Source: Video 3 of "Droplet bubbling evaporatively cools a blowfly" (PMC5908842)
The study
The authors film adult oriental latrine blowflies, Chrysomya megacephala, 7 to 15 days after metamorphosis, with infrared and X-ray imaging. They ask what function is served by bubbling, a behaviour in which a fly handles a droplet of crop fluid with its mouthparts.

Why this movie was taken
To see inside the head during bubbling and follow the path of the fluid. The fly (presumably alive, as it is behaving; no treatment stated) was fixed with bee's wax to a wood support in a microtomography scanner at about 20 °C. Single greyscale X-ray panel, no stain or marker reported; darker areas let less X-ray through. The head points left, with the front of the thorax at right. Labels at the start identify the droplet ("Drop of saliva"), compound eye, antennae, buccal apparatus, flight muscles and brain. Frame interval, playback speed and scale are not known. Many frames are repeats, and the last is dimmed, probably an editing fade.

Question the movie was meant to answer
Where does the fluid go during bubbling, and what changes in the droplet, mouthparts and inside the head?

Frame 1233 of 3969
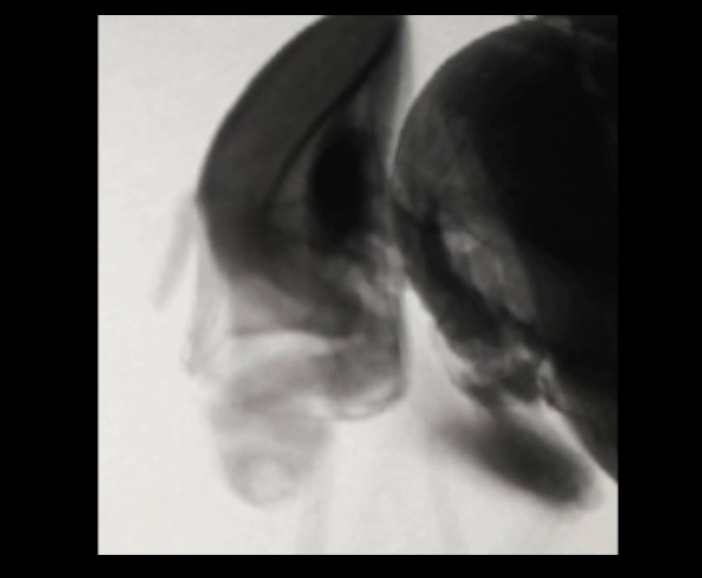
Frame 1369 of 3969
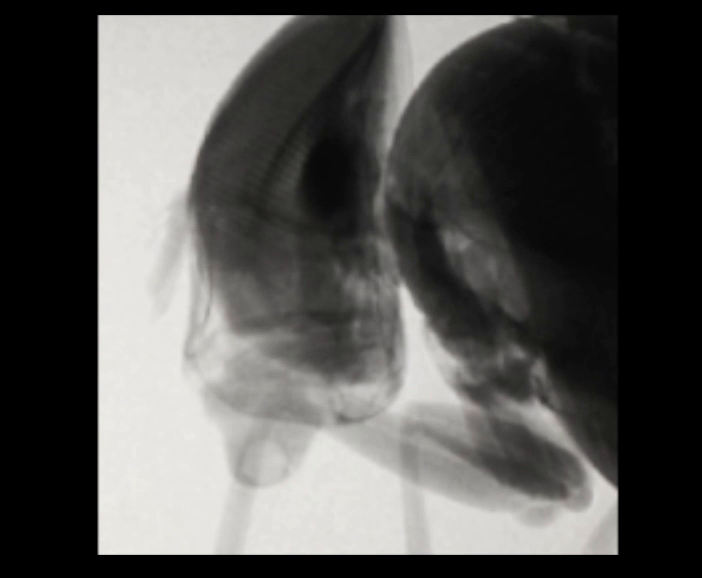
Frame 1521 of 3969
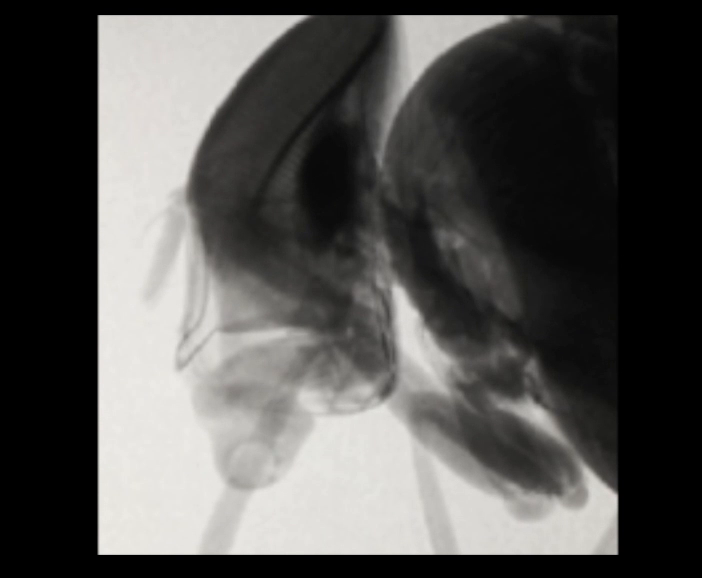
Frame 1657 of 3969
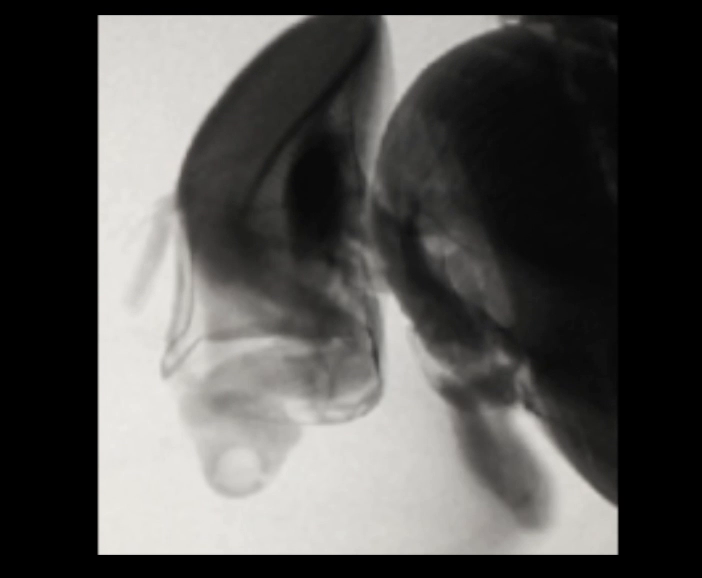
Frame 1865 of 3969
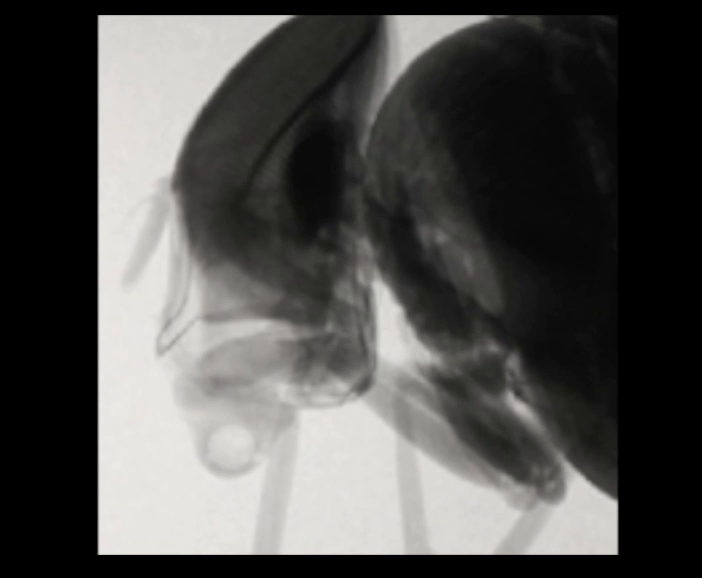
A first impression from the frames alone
Head and thorax darken and clear together, as a blood and air-sac cycle would, so the dense body may not be swallowed fluid. Seen: a dense body builds below the brain while the thoracic pale patch dims, then breaks into pale pockets as the patch brightens (clearing around 1040-1114, 2004, 3229 and 3785-3793). This recurs through long leg holds, persists through sweeps, and in the later episodes the drop does not measurably change. Known: in other blowflies, periodic heartbeat reversal moves haemolymph between the front of the body and the abdomen and alternately compresses and expands air sacs in the head and thorax. Inference: that cycle predicts same-direction changes in both places and repetition without drop change. A filling foregut explains the head body but needs a second pressure effect to explain the thorax. If so, part of the darkening the authors' legend attributes to the oesophagus or foregut would be circulatory and ventilatory, and could itself carry heat between head and thorax.

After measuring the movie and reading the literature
Fly's head darkens with thorax, not droplet
In an X-ray movie of one blowfly holding a droplet, a dark patch in the head that the authors read as pooled, cooled fluid fills and empties just after a pale patch in the thorax does the same, while the droplet changes far less than swallowing would require, so air sacs being squeezed is a likelier but unproven cause.

What decides the mechanism could not be tested: heart direction, abdominal movement, a contrast meal and a fly without a droplet are all absent, and no other movie is X-ray. What follows concerns one fly.

The source paper labels a dark body below the brain as cooled fluid in the oesophagus and suggests it cools the brain. The first reader noticed that a pale patch at the front of the thorax darkens and clears with it.

That holds. A pixel map with no preset head region picks out this body and a weaker column behind the brain as what follows the thorax. The traces correlate at 0.69 (95% null 0.30), and at 0.50 after regressing out motion, eye and muscle density. In three leg-still windows r is 0.82-0.85. Change is in the same direction in 5 of 5 dark/clear pairs. The thorax is first in 10 of 13 transitions, with 1 tie and 2 the other way; the best lag is 35 frames (bootstrap 28-42).

Against this, muscle density also correlates with both regions (0.59, 0.51), one pair includes a general density shift, and the cycle is irregular.

The droplet supplies the sharpest available test. Fluid leaving the body for the drop, or the reverse, should balance. In the cleanest episode the body loses about 1081 density units while the drop goes from 1273 to 1223; the slope is +11 where exchange predicts about -1300. Over six windows the drop changes by at most about 22% of the prediction in 6 of 6. However, 4 of 6 change in the exchange direction, legs touch some measuring boxes, and the greys are uncalibrated. A minor exchange therefore remains possible; one-for-one exchange does not fit. The measurement does detect the drop's slow shrinkage.

The best reading is a pressure or haemolymph cycle that squeezes thoracic, then head air sacs (about 0.55). The dark body breaking into pale pockets, the column behind the brain and the thoracic lead favour it. That the pale areas are air sacs, and that the heart drives them, is inference. Abdominal pumping or struggling would look alike.

The main rival is crop fluid rising to the head oesophagus and returning without reaching the drop (about 0.27). Nothing here excludes it; a radio-opaque meal would.

Air-sac cycling by X-ray is known in crickets, and blowfly heart reversal is known from work I reached only through citations, so this is a new case of a known kind. It weakens this movie as evidence for droplet fluid pooling beside the brain. It does not bear on the paper's infrared evidence of cooling.

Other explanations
1. Crop fluid moves between crop/thoracic gut and head oesophagus without reaching the drop, with pressure changing the thoracic patch: about 0.27. For: the authors draw the oesophagus there; drop need not change; could also give a thoracic lead. Against: needs a second mechanism for a thoracic change of 0.38-0.49 OD and for pockets behind the brain. Not excluded by any test here.
2. Droplet fluid re-ingested and pooled (the paper's reading) as main cause: about 0.1. For: 4 of 6 windows have small drop changes in that direction, and the drop shrinks over the movie. Against: 6 of 6 windows at or below about 22% of the expected change, slope +11 versus -1300 in the cleanest episode. May contribute a minor part.
3. Rotation, brightness, legs, head movement: about 0.05. For: muscle and head-height correlations. Against: partial r = 0.50, still-leg windows 0.82-0.85, eye nearly flat, local difference images.
4. Feeding-muscle or gut-wall movement alone: about 0.03; does not explain the thorax.

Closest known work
PMC5908842 (source, opened): same spot and darkening, attributed to oesophagus/foregut fluid; no thoracic comparison.
PMC11418177 (nearest other paper, passages opened): hawkmoth pressure and X-ray study; says heartbeat reversals are characteristic in different insect orders and continue in flying Calliphora. It cites Wasserthal 1999 and 2014 on blowfly heart reversal and tracheal ventilation; these are the closest prior work, seen by title only, not available in searches and not read.
PMC5007674 (passages opened): X-ray of cyclic air-sac compression in bell crickets, mean period 8.7 s; different insect, no droplet, mainly one air sac.
PMC2944847 (passages opened): mosquito heart reversal and abdominal contractions; lists tracheal ventilation and thermoregulation among proposed functions.
PMC5861067 (listing only): X-ray of mosquito drinking pumps.
Left as new, subject to the unread papers: in one Chrysomya holding a droplet, the head body follows a thoracic patch by about 35 frames and is largely not balanced by the droplet.

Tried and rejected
A first head box placed by eye gave only r = 0.26; the final box was placed on the map's hot spot, so its r is favoured by selection (the dense body is visible there independently). Single-template head tracking hit its bounds and was replaced. Automatic bubble-ring fitting failed, unused. Detrended drop correlations had mixed signs: 0.29, -0.93, -0.59, 0.26, 0.60, 0.62; so I re-measured six windows against the predicted exchange size with two box widths. Time-adjusted slopes there ranged from -250 to +209. No heartbeat-rate peak was found; with every 7th frame and blurred exposures that absence means nothing.

